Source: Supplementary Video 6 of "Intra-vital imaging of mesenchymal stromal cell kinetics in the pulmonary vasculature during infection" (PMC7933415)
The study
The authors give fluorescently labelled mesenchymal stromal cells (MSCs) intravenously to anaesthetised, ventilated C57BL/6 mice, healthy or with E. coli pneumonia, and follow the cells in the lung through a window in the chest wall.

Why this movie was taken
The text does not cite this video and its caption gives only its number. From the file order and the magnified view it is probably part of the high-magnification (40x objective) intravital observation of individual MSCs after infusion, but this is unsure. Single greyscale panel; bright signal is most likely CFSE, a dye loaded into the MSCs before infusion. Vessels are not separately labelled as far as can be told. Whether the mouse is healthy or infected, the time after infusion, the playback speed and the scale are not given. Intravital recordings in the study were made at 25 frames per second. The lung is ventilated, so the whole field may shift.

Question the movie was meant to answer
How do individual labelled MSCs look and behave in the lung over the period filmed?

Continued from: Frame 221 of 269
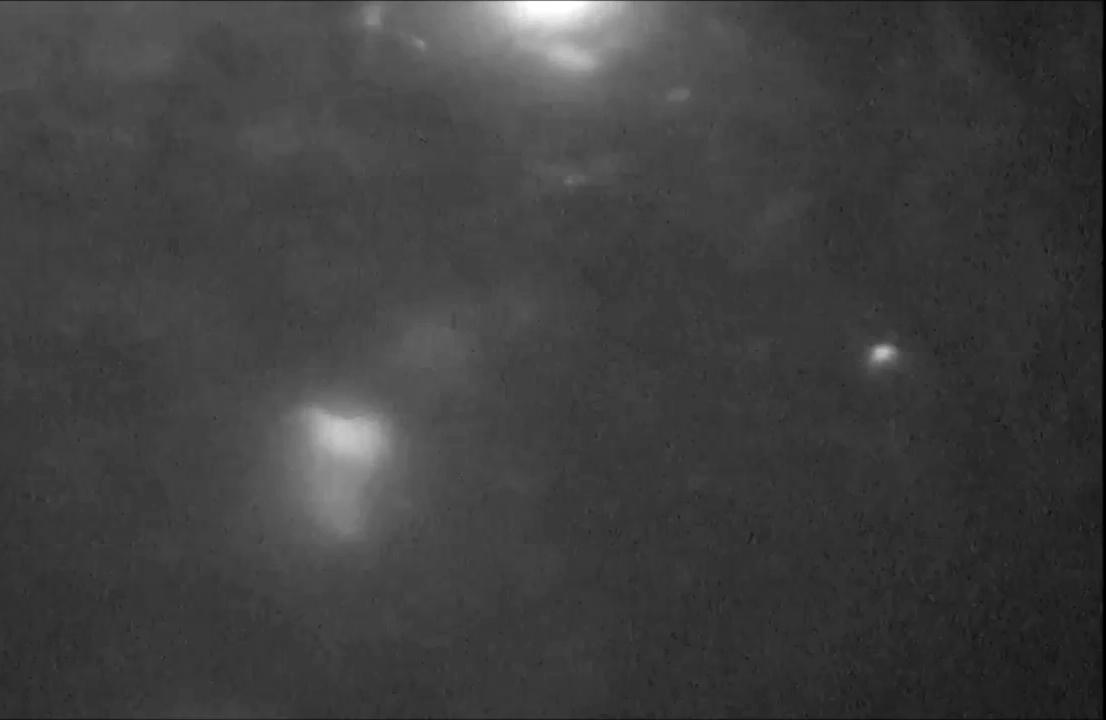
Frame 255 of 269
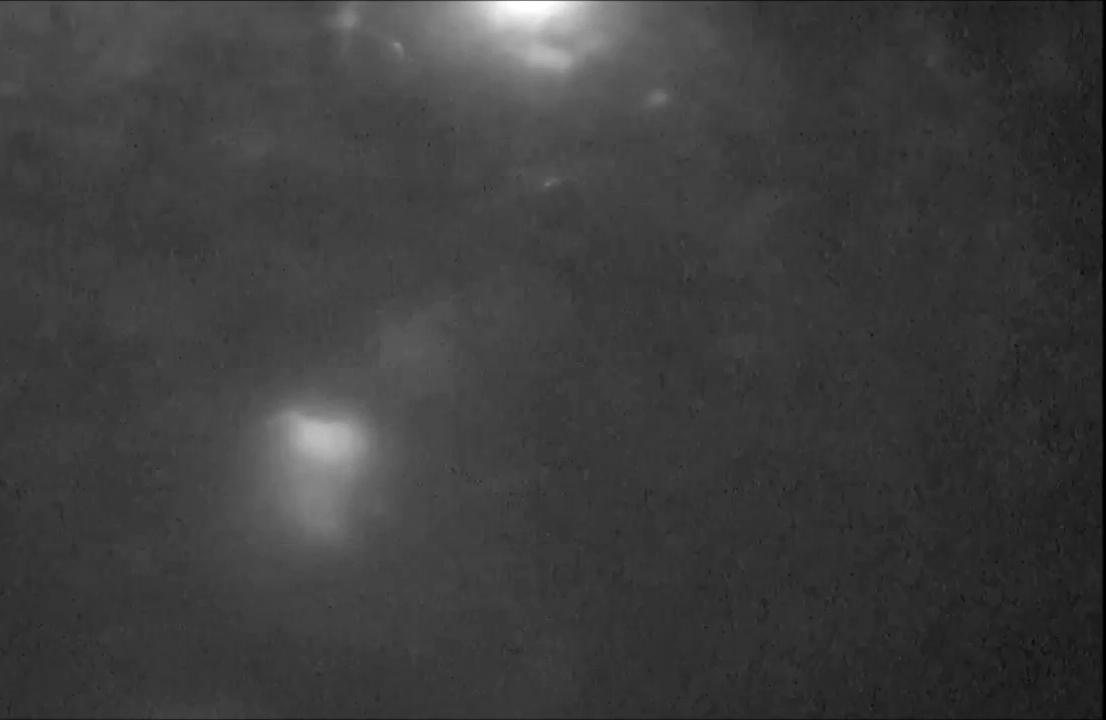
The small compact body breaks loose while the MSCs stay lodged. Through frame 244 it rides with the tissue at nearly its old spacing, blurring at the breath-like stretches of frames 232 and 244 and resharpening between them. At frame 245, as the tissue recoils, it has jumped about 0.7 of an MSC width relative to the blocky MSC. It pauses there to frame 248, then moves on at frames 249 and 250, first two-part and elongated, perhaps turned or stretched in a vessel. It has then covered about 1.4 MSC widths in all. At frame 251 it is gone, although it was sharp one frame before and the blocky MSC and nearby small spots keep similar focus, so ordinary defocus explains this poorly.

Blood flow probably carried it off, although a dive to deeper layers is possible. Release begins at a stretch and its recoil, when compressed capillaries might reopen, but the final step comes during rest and one event cannot establish that link.

The blocky MSC keeps its corner and taper, and its fainter neighbour sharpens at each stretch in the same place. The cells' larger size probably wedges them more firmly than this small body.

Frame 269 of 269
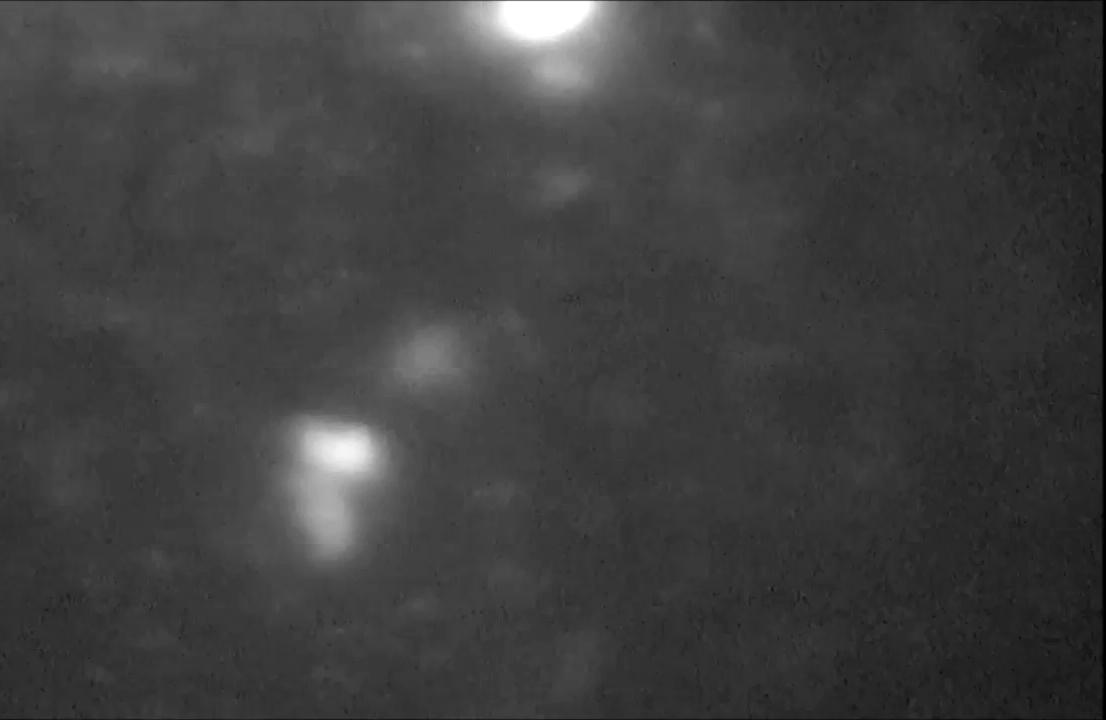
The movie ends with the MSCs still lodged while the ventilated lung completes another breath-like cycle. Stretches at frames 256 and 268 bracket a rest from about frame 262 to 267. This 12-frame interval matches that between frames 232 and 244, so the late rhythm is regular at about 10 distinct images, or 0.40 s if 25 were recorded each second.

The compact body does not return at any phase, although small spots near the edge body resharpen at rest, in the layer where it was previously sharpest. This strengthens the case that blood flow carried it off, although its exit was not seen.

At frame 269 the blocky MSC loses its spur and resolves into two lobes as its fainter neighbour stays bright in place. The focus has probably reached deeper than at frame 257, so neither division nor retraction is needed; one cell or two remains unsettled. Over roughly 9 seconds, if recording was at 25 images per second, the large MSCs resist repeated stretch without visible crawling or shedding, while one smaller body slips and probably leaves. Longer-term retention and viability remain untested.

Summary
Intravenously infused MSCs meet the lung's narrow capillaries first, and large cells can wedge there, probably helped by adhesion. MSCs of about 20 µm face mouse lung capillaries of about 5 µm (PMC11606219). Here the MSCs are already lodged at frame 1. The blocky MSC keeps its flat edge, corner and taper for all 269 frames. About one frame in six is a repeat, so this is 224 distinct images, about 9 s if 25 were recorded each second.

The tissue carries the cells through repeated shared shifts, probably ventilator breaths, about every 14 frames early (5, 19, 34, 48, 62; roughly 0.48 s) and 10–13 frames later (roughly 0.36–0.44 s). Most apparent rounding and resharpening reverses with these shifts, so it is probably focus. After frame 121 the tissue also drifts, taking the lower cell out of view and bringing in another bright body, probably an MSC.

A smaller fluorescent body, at its sharpest about a fifth of the blocky MSC's width, behaves differently. It appears beside the fainter cell at frames 19 to 21, travels three to four MSC widths from 23 to about 34, and is then held to 161. It slips between 161 and 170, creeps again near 195–198, jumps at 245, moves on at 249–250 and is gone at 251. Blood flow probably carried it off.

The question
The movie answers this partly. Individual MSCs look compact and non-spherical, with tapering or curved shapes, as if moulded by vessels. They behave as arrested cells: frames 1, 61 and 115 show nearly the same arrangement, and the blocky MSC and its fainter neighbour keep their spacing at 177 and 269. I saw no crawling, detachment or shedding from them, though the small body first appears so close to the fainter cell that shedding there cannot be excluded, and the lower cell's later fate is untested because it leaves view. The small body's slip (161–170) and loss (244–251) show that not every labelled body is firmly held. Unlabelled vessels, uncertain playback and the short record leave vascular location, slow migration, viability and any effect of infection unanswered.

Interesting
First, the small body moves, stops, slips and disappears while the larger MSCs stay. This could mean that size governs retention. Two of its larger moves (164–166 and 244–245) span a stretch and its recoil, so breathing may open or narrow vessels, but the slip began at rest (161–163) and the last steps before its loss (248–251) also came at rest. I am fairly sure of the slip, but unsure of the body's identity or any breathing link. Sized beads or sorted cells, with airway pressure recorded and ventilation paused, would test this.

Second, the blocky MSC's taper and second lobe recur with focus. They could be one cell extending down a branch or two cells stacked in a vessel; I cannot choose. Nuclear and membrane dyes with fast confocal or two-photon z-stacks would decide.

Third, the early traveller follows a curved path near arrested MSCs, so some nearby vessels probably stay perfused. Whether MSCs divert flow locally is a guess. Plasma dextran and labelled red cells, imaged before and after infusion, would measure it.

